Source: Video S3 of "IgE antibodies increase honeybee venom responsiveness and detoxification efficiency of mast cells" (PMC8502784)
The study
The authors test how IgE antibodies affect the responses of cultured mouse and human mast cells to honeybee venom, and how products released by mast cells act on the venom.

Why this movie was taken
It is one of three time lapses of mouse fetal skin-derived cultured mast cells, incubated overnight with serum from mock-injected or venom-injected mice and then exposed to 10 µg/ml venom. File order suggests this is the condition with serum from venom-injected mice, pre-treated with an anti-IgE antibody to block its IgE; the frames do not name the condition, so this is not certain. Single field, merged real-time confocal fluorescence: Fluo-4 (green, calcium), avidin-sulforhodamine (AvidinSR, red, binds heparin of mast cell granules exposed during degranulation) and To-Pro-3 (turquoise, viability dye marking dead or dying cells). Printed clock 0 to 61 min. Scale bar 20 µm.

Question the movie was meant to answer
Do individual mast cells degranulate or lose viability after venom exposure in this serum condition, and when?

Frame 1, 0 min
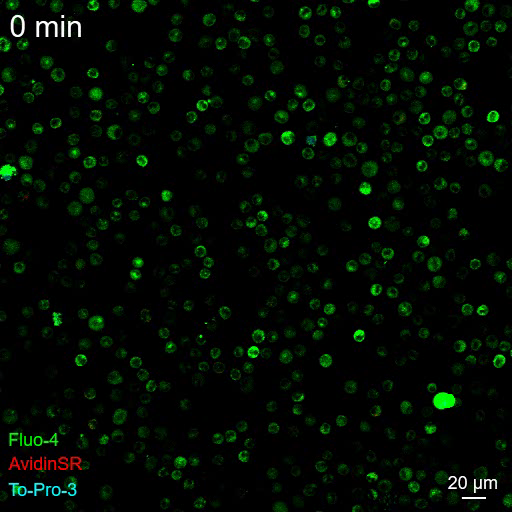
These are mouse skin-derived mast cells, rounded and packed with secretory granules in which positively charged proteases and histamine are held on heparin. IgE from the overnight serum normally occupies FcεRI on their surface. When a venom allergen crosslinks that IgE, Syk and PLCγ signalling releases stored calcium and opens store-operated channels, and granules fuse with the plasma membrane. Exposed heparin would then bind AvidinSR. Venom also has routes that need no IgE: melittin permeabilises membranes, and cationic peptides can trigger mast cells directly. Calcium flooding through a damaged membrane would also raise Fluo-4, so To-Pro-3 entry helps separate lysis from regulated secretion. The serum is uncertain: of the paper's other two mast cell movies, one shows spreading heparin exposure and one does not, as expected of the two venom-serum conditions, and their place in the supplement makes this more probably the mock-serum control. Either way, venom would act here with little or no usable venom-specific IgE.

At 0 min the population, close to 400 cells, is mostly resting and intact. Most cells hold dim to moderate Fluo-4, often as a rim around a darker interior, probably where nucleus or granules exclude dye. Brightness varies between cells, reflecting calcium, dye loading or focal depth. AvidinSR shows only faint traces on a few cells, so little heparin is exposed. To-Pro-3 marks only a couple of cells or clumps, probably casualties of handling. One very bright, enlarged body may be a calcium-overloaded cell or a small aggregate.

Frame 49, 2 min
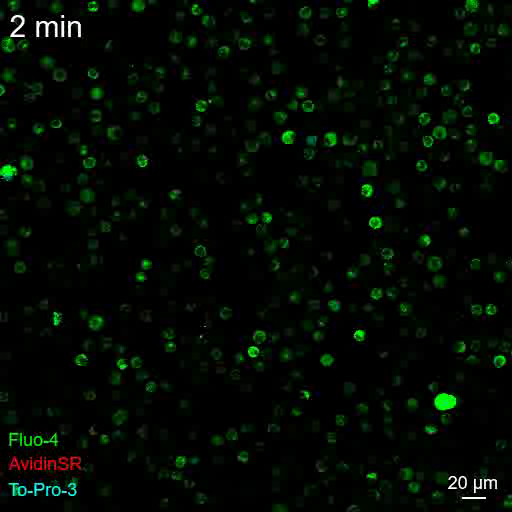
The mast cells stay essentially at rest over these two minutes, with no population-wide calcium rise. Most keep their dim Fluo-4 rim, and the cells that started bright stay bright. The loss of faint cells at 2 min is a video compression effect that appears abruptly and hides over a third of the population, so it should not be read as falling calcium or cell loss. One or two isolated cells look brighter, but loosely settled cells also shift, so they may simply have entered the focal plane.

AvidinSR remains limited to faint rims on a few cells that carried them at the start, giving no sign of new granule exocytosis. To-Pro-3 shows no clear new wave of dying cells.

This quiet says little yet about IgE. In the companion movie where mast cells do degranulate, the first heparin ring appears only after about 8 min and without an obvious Fluo-4 rise. Two silent minutes therefore fit absent or blocked venom-specific IgE, a response still to come, sublytic venom, or venom that has not reached the cells.

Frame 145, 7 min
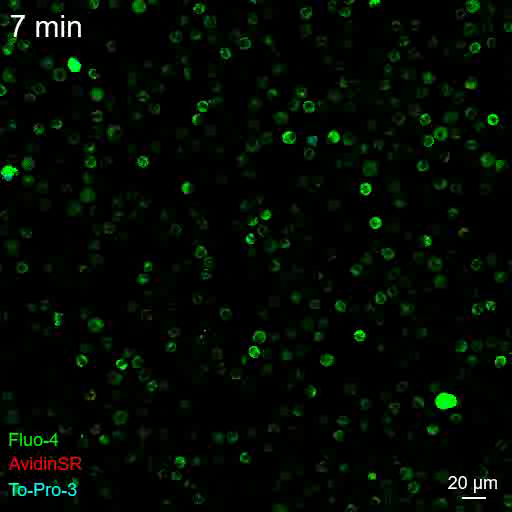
The mast cells still mount no shared response by 7 min. Most keep their dim Fluo-4 rims, and only isolated cells change. One intensely Fluo-4-bright body, slightly larger than its neighbours, arrives within about 20 s at 4 to 5 min near the upper left, where no cell had been, and stays bright. It already carries To-Pro-3 on arrival and does not gain more, so it is probably a permeable cell or clump that settled into focus rather than a local calcium surge. Another cell brightens in Fluo-4 from about 4 min while shifting by about one cell diameter, so refocusing could explain it.

Near the centre, a cell carrying Fluo-4 and some To-Pro-3 appears just as abruptly at about 4 min and persists. Its membrane is also compromised, and it too has probably drifted in.

AvidinSR shows at most a slightly stronger trace on one cell, so there is no clear wave of granule exocytosis. The degranulating companion movie is still silent at this age too, so 7 min of quiet does not yet exclude an IgE response.

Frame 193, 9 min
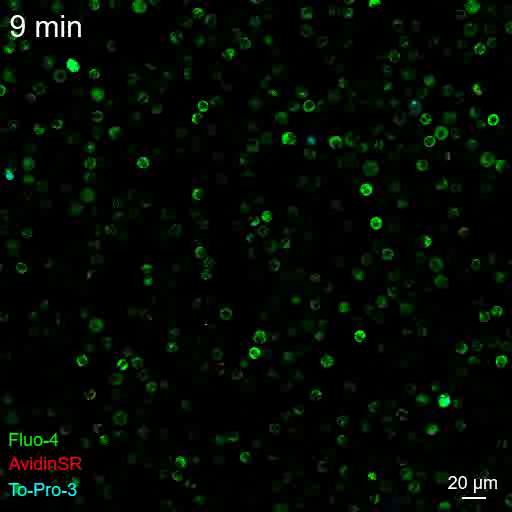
Individual mast cells are losing membrane integrity, while most of the population stays quiet. Three already bright bodies empty their Fluo-4 in turn. The one at the field edge, To-Pro-3-positive since the start, loses more than half its signal between about 7 and 8.5 min as its To-Pro-3 brightens. The permeable cell near the centre fades over about 7.5 to 9 min, although it may also be leaving focus. The largest body holds its intense signal until just after 8 min, then takes up To-Pro-3 at about 8.6 min and has lost roughly half its Fluo-4 soon after 9 min, its footprint shrinking and becoming ragged. To-Pro-3 entry and dye loss are thus nearly simultaneous, as expected when a calcium-overloaded membrane fails: one dye reaches nucleic acids while the other leaks out.

In the upper right cluster, a dim cell that has sat there since 0 min begins to stain with To-Pro-3 at about 8 min, so this is death in place. AvidinSR does not rise on the dying cells or their neighbours, so this looks like lysis without detectable heparin exposure. Melittin and phospholipase A2 could cause it, but so few deaths could also be cells that were already failing. Most cells keep their Fluo-4 rims, with no sign of a shared IgE-type response.

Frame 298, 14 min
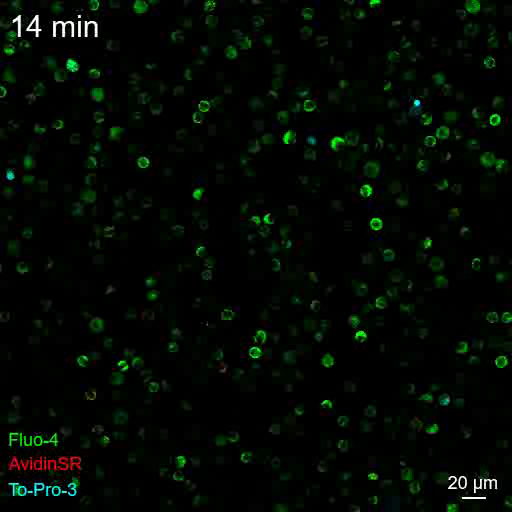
Membrane failure is running to completion in a few mast cells while the rest stay intact. The large body near the lower right, which took up To-Pro-3 at about 9 min, keeps draining: about a third of its Fluo-4 is left by 10 min and a fifth by 11 to 12 min, after which it persists as a dim To-Pro-3-positive remnant. Its dye leakage therefore takes two to three minutes after To-Pro-3 entry. In the upper right cluster, the faint To-Pro-3 cell gains a compact, intense spot at one pole from 10 min while its larger round body stays dim beneath it. This is probably condensed chromatin in an eccentric nucleus, with the granule-filled cytoplasm beside it. The bright body near the upper left, To-Pro-3-positive since it arrived, becomes grainier and has lost about a third of its Fluo-4, so a permeable cell can also leak slowly.

One dim cell brightens in Fluo-4 at about 11 to 12 min and stays bright, but shifts by about a cell diameter, so refocusing could explain it. AvidinSR shows no clear rise even on dying cells, again favouring scattered lysis over regulated exocytosis.

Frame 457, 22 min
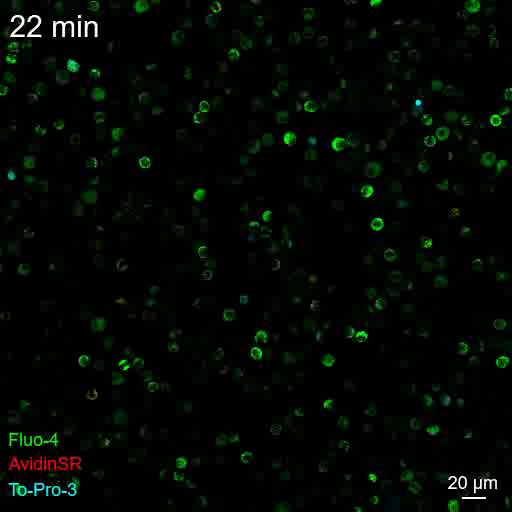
Most mast cells tolerate the exposure through 22 min, keeping their Fluo-4 rims and excluding To-Pro-3, while the few failing cells decline slowly. The whole field dims gradually in Fluo-4, as it also does in the companion movies, so dye loss or bleaching explains this better than falling calcium. The bright, grainy body near the upper left is down to about half the total signal it arrived with, while its To-Pro-3 stays constant. Its membrane was therefore already open, and its dye drains over many minutes rather than in one rupture. The compact To-Pro-3 spot in the upper right cluster persists, and the lower right remnant stays dim, so neither recovers. A small To-Pro-3-positive cell appears within seconds just below the centre at 22 min, where nothing was visible, and holds a steady signal, so it has probably settled into focus already dead.

AvidinSR traces persist on a few cells, including one on the right and one at lower left, with no spreading wave of heparin exposure. The degranulating companion movie has many heparin-ringed cells by 13 min. Continued quiet here at 22 min is therefore informative: it fits absent, blocked or insufficient IgE crosslinking, with venom damage mostly below the lytic threshold, provided venom has arrived.

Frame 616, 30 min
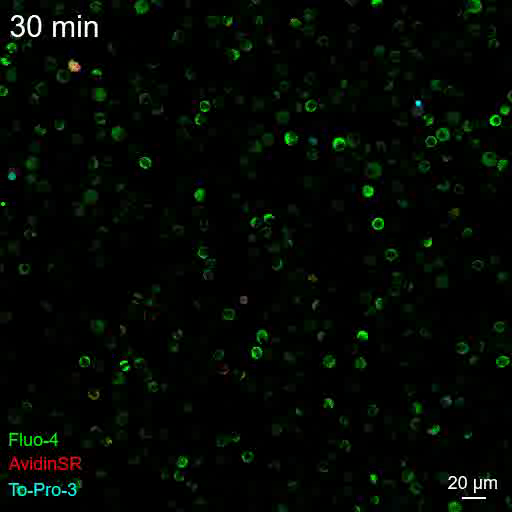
Dying mast cells are now exposing granule heparin to AvidinSR, minutes after their membranes became permeable. The large grainy cell or clump near the upper left gains AvidinSR from about 23 to 24 min, and by 30 min that signal dominates. The small To-Pro-3-positive cell just below the centre follows at about 26 min. The one at the left edge and the body of the dead cell in the upper right cluster begin at about 28 to 30 min. To-Pro-3 hardly changes in any of them, so AvidinSR adds to the stained nucleus rather than replacing it. In the left edge and upper right cells it labels cytoplasm beside the nucleus, where granules would lie.

Growing membrane damage could explain this: To-Pro-3 is small and enters early, whereas avidin, a large protein, probably needs wider breaches to reach heparin still inside. Yet these four start within about 7 min of each other although they became permeable at very different times, and the lower right remnant does not join them. A shared trigger, such as more venom or AvidinSR reaching the cells now, is therefore also possible. Late granule release from a calcium-overloaded cell could look similar.

Most other cells keep their Fluo-4 and exclude To-Pro-3, with no population-wide AvidinSR rise, so this still looks like scattered lysis rather than an IgE-type response.

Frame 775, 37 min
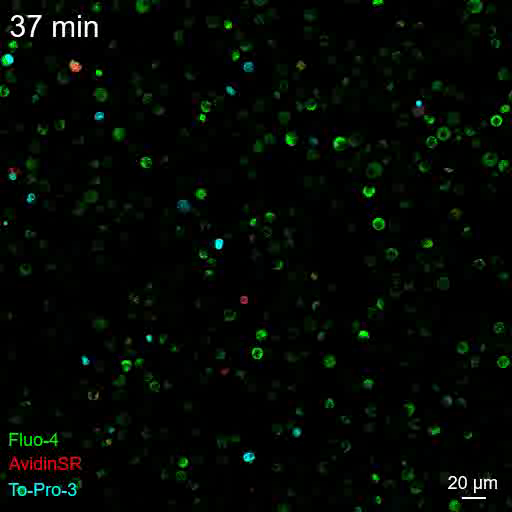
Mast cells are now losing membrane integrity in quick succession, so scattered death has become an accelerating wave. One new To-Pro-3-positive cell is visible at 34 min, several by 36 min and about a dozen by 37 min, all in the left and central part of the field and none toward the right. Uniform venom should not favour one side, so this suggests that venom arrives or builds up from the left.

Each death is fast: To-Pro-3 typically fills the cell outline within about 10 to 20 s, then falls by about half within a minute as the stain shrinks to a compact nucleus. Several, including cells at lower left, lower centre and upper left, had Fluo-4 at the same spots and lost it in that minute. Others seem to start from nothing, but with the same rapid flash, so most are probably dim cells lost to compression rather than dead cells drifting in. No obvious calcium surge comes first at about 9 s sampling, though a briefer one could be missed.

The newly permeable cells carry little AvidinSR, whereas all four earlier AvidinSR-positive casualties now show it more strongly.

Melittin and phospholipase A2, which act synergistically (PMC7221120), are probably crossing a lytic threshold. Late venom arrival is a serious alternative, so the earlier quiet may not have been tolerance. Most visible cells still exclude To-Pro-3.

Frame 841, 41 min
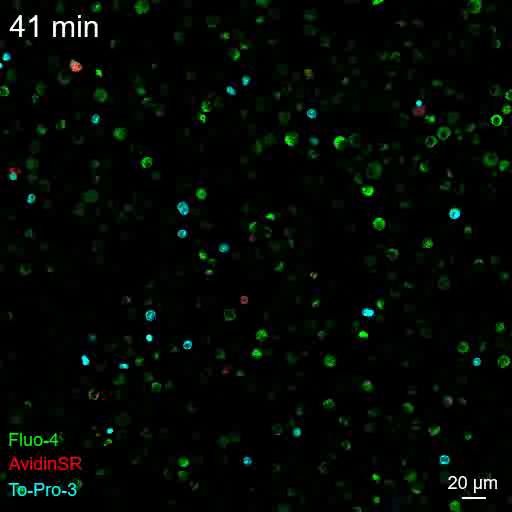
Mast cell lysis continues cell by cell and now reaches the right side of the field, with about ten more cells becoming To-Pro-3-positive by 41 min. The earlier deaths were confined to the left and centre, so the wave is moving across, as a front of venom reaching its lytic dose would. Most cells still exclude the dye and hold Fluo-4, including many where the wave has already passed. Each cell therefore probably also has its own damage threshold, perhaps set by how much melittin and phospholipase A2 injury its membrane can repair.

One cell at lower left shows the sequence well: it holds moderate Fluo-4 until about 39 min, brightens slightly at 40 min as To-Pro-3 appears, then loses its Fluo-4 and is left compact and strongly To-Pro-3-positive by 41 min. That fits calcium entering just as the membrane fails, followed by dye leakage. Another in the upper right turns from a Fluo-4 rim to a To-Pro-3-filled cell within seconds. Some new cells appear where no clear cell was visible, but they show the same quick flash and compaction, so they are more likely cells too dim to see than arrivals.

Newly permeable cells still show almost no AvidinSR, while it persists in older casualties and strengthens on the dead cell in the upper right cluster. Heparin exposure lags behind lysis where it happens at all.

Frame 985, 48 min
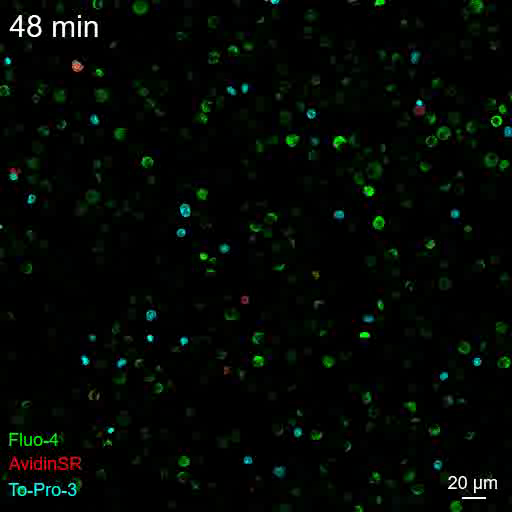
Lysis has slowed from a wave to a trickle, and most visible mast cells still hold Fluo-4 and exclude To-Pro-3. Five more To-Pro-3-positive cells appear between 41 and 43 min, four of them in the right half, completing the passage of the wave across the field. Recruitment then almost stops up to 48 min. Altogether some 27 cells died in this burst, about 7% of those visible at 0 min. The passing wave probably removed the most vulnerable cells, while survivors either repair melittin and phospholipase A2 damage or face less active venom.

Two fresh casualties, right of centre and toward the right edge, dim sharply between 41 and 42 min and then stay To-Pro-3-positive. Nearly all the burst deaths dim in this way within a minute, so the cause is probably shared, such as the nucleus compacting and stained material leaking from the cytoplasm, rather than a chance focus change.

AvidinSR persists on older casualties, but those from 36 to 37 min still lack it some 11 min later. Heparin exposure evidently does not follow every lysis, at least not on this time scale. There is still no population-wide degranulation.

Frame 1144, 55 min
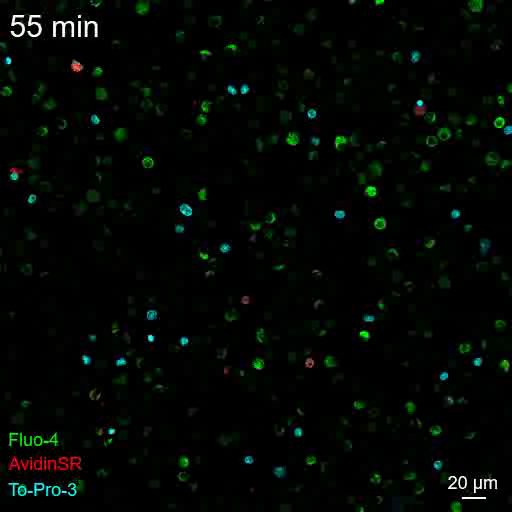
The mast cell population has nearly settled: most visible cells still hold Fluo-4 and exclude To-Pro-3, and lysis has almost stopped. Toward the right, a dim To-Pro-3-positive body appears at about 54 min where no clear cell was visible and strengthens slowly. It lacks the quick flash and compaction of the earlier deaths, so it may have drifted into focus.

One grainy, AvidinSR-bright cell appears within about 20 s between 54 and 55 min beside a Fluo-4-positive neighbour in the lower centre. No distinct cell was visible there beforehand, and it arrives fully labelled with some To-Pro-3 as well. It therefore resembles the older casualties and is probably an already dead cell settling into focus rather than one degranulating in place. In the degranulating companion movie, secreting cells instead build a clean AvidinSR ring over minutes without To-Pro-3. Its neighbour does not change.

The 36 to 37 min casualties still lack clear AvidinSR some 18 min on, strengthening the view that lysis need not expose heparin. Survivors probably repair melittin damage or face depleted venom. There is still no shared calcium rise or degranulation.

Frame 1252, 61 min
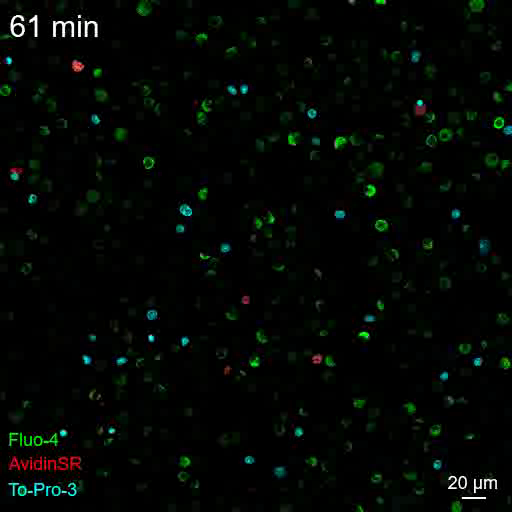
The mast cell population ends the hour largely stable, with most visible cells retaining Fluo-4 and excluding To-Pro-3. Fluo-4 across the field is about half its level at 3 min, a steady fade also seen in the companion movies and probably due to bleaching or dye loss. One bright To-Pro-3-positive cell appears at the lower left at about 59 min. It shows first as a stained rim of full cell size, then fills and shrinks to a compact bright nucleus, the same course as the earlier deaths. It is therefore probably a late lysis of a cell too dim to see, not a dead cell drifting in.

The AvidinSR-positive cell in the lower centre changes little in brightness, then shifts by about a cell diameter toward its unchanged Fluo-4-positive neighbour, so it is loose and tells us little about new secretion. AvidinSR also persists on older casualties, while the burst casualties still lack it.

Overall, this movie shows a delayed burst of death around 34 to 43 min, spreading from left to right, without synchronized degranulation. That fits venom lysis with little IgE-driven secretion, probably involving melittin and phospholipase A2. It would be expected with mock serum as well as with blocked IgE, so it cannot establish which was used.

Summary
Mast cells store proteases and histamine on heparin in granules. Crosslinking of FcεRI-bound IgE normally triggers calcium signalling and exocytosis, exposing heparin to AvidinSR. Venom can also damage membranes without IgE, admitting calcium and To-Pro-3.

The mast cells showed no shared calcium rise or degranulation at any time. Until about 30 min most kept their Fluo-4 rims, which dimmed slowly as in the companion movies. A few bright, probably already failing cells or clumps lost Fluo-4 over minutes, the largest as it took up To-Pro-3 at about 9 min. Four early casualties exposed heparin from about 23 to 30 min, with To-Pro-3 unchanged. Between 34 and 43 min about 27 cells became To-Pro-3-positive, beginning on the left and reaching the right several minutes later. Each typically filled with To-Pro-3 within 10 to 20 s, then shrank to a compact nucleus within a minute. Death then almost stopped, and most visible cells still excluded To-Pro-3 at 61 min. This fits venom lysis, probably by melittin and phospholipase A2, sweeping across cells of unequal resistance.

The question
The movie answers this partly. A minority of mast cells lose viability: a few early, then about 7% of the roughly 390 cells countable at 0 min in the 34 to 43 min burst, clear when 30 and 41 min are compared. That fraction is approximate, because compression hides over a third of cells after 2 min and some drift. Degranulation is rare at most. At 61 min only a handful of cells carry strong AvidinSR. Several were permeable first (9, 30 and 41 min), so lysis may have exposed their heparin, and the lower-centre one at 55 min arrived already labelled. The assay does reveal degranulation: in one companion movie, heparin rings form on cells without To-Pro-3 from about 8 min and on many cells by 13 min. Supplement order and that contrast make this movie more probably the mock-serum control than the anti-IgE condition, but the frames cannot prove it. They also do not show when venom arrived. The other low-degranulation companion has only a few To-Pro-3-positive cells and no burst, so the burst is not a regular effect of venom without usable IgE.

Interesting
1. Death sweeps from left to right over about 9 min, then nearly stops. Venom may have reached the cells late as a front, or a dose gradient may set when each membrane fails. I am fairly sure of the burst and its direction (27 cells, one field), unsure of its cause. Tracer dye added with venom, addition from the opposite side, a dose series and re-dosing survivors would separate these.

2. Dead cells fall into two groups: four early casualties expose heparin, while almost all burst casualties still lack AvidinSR after about 20 min. The four began within about 7 min of each other despite becoming permeable at different times, and one early remnant never joined them. They may differ in granule content or breach size, or a shared late trigger may have acted. I am moderately confident of the two groups. Tethered cells with a granule-membrane reporter, differently sized dextrans and purified melittin with or without phospholipase A2 would test this.

3. To-Pro-3 signal drops by about half within a minute of filling each burst casualty, as the stained area shrinks. The nucleus may compact while stained RNA or dye leaves the cytoplasm. I am confident of the pattern, not of the mechanism. Z-stacks with a histone reporter and an RNA dye would show which it is.

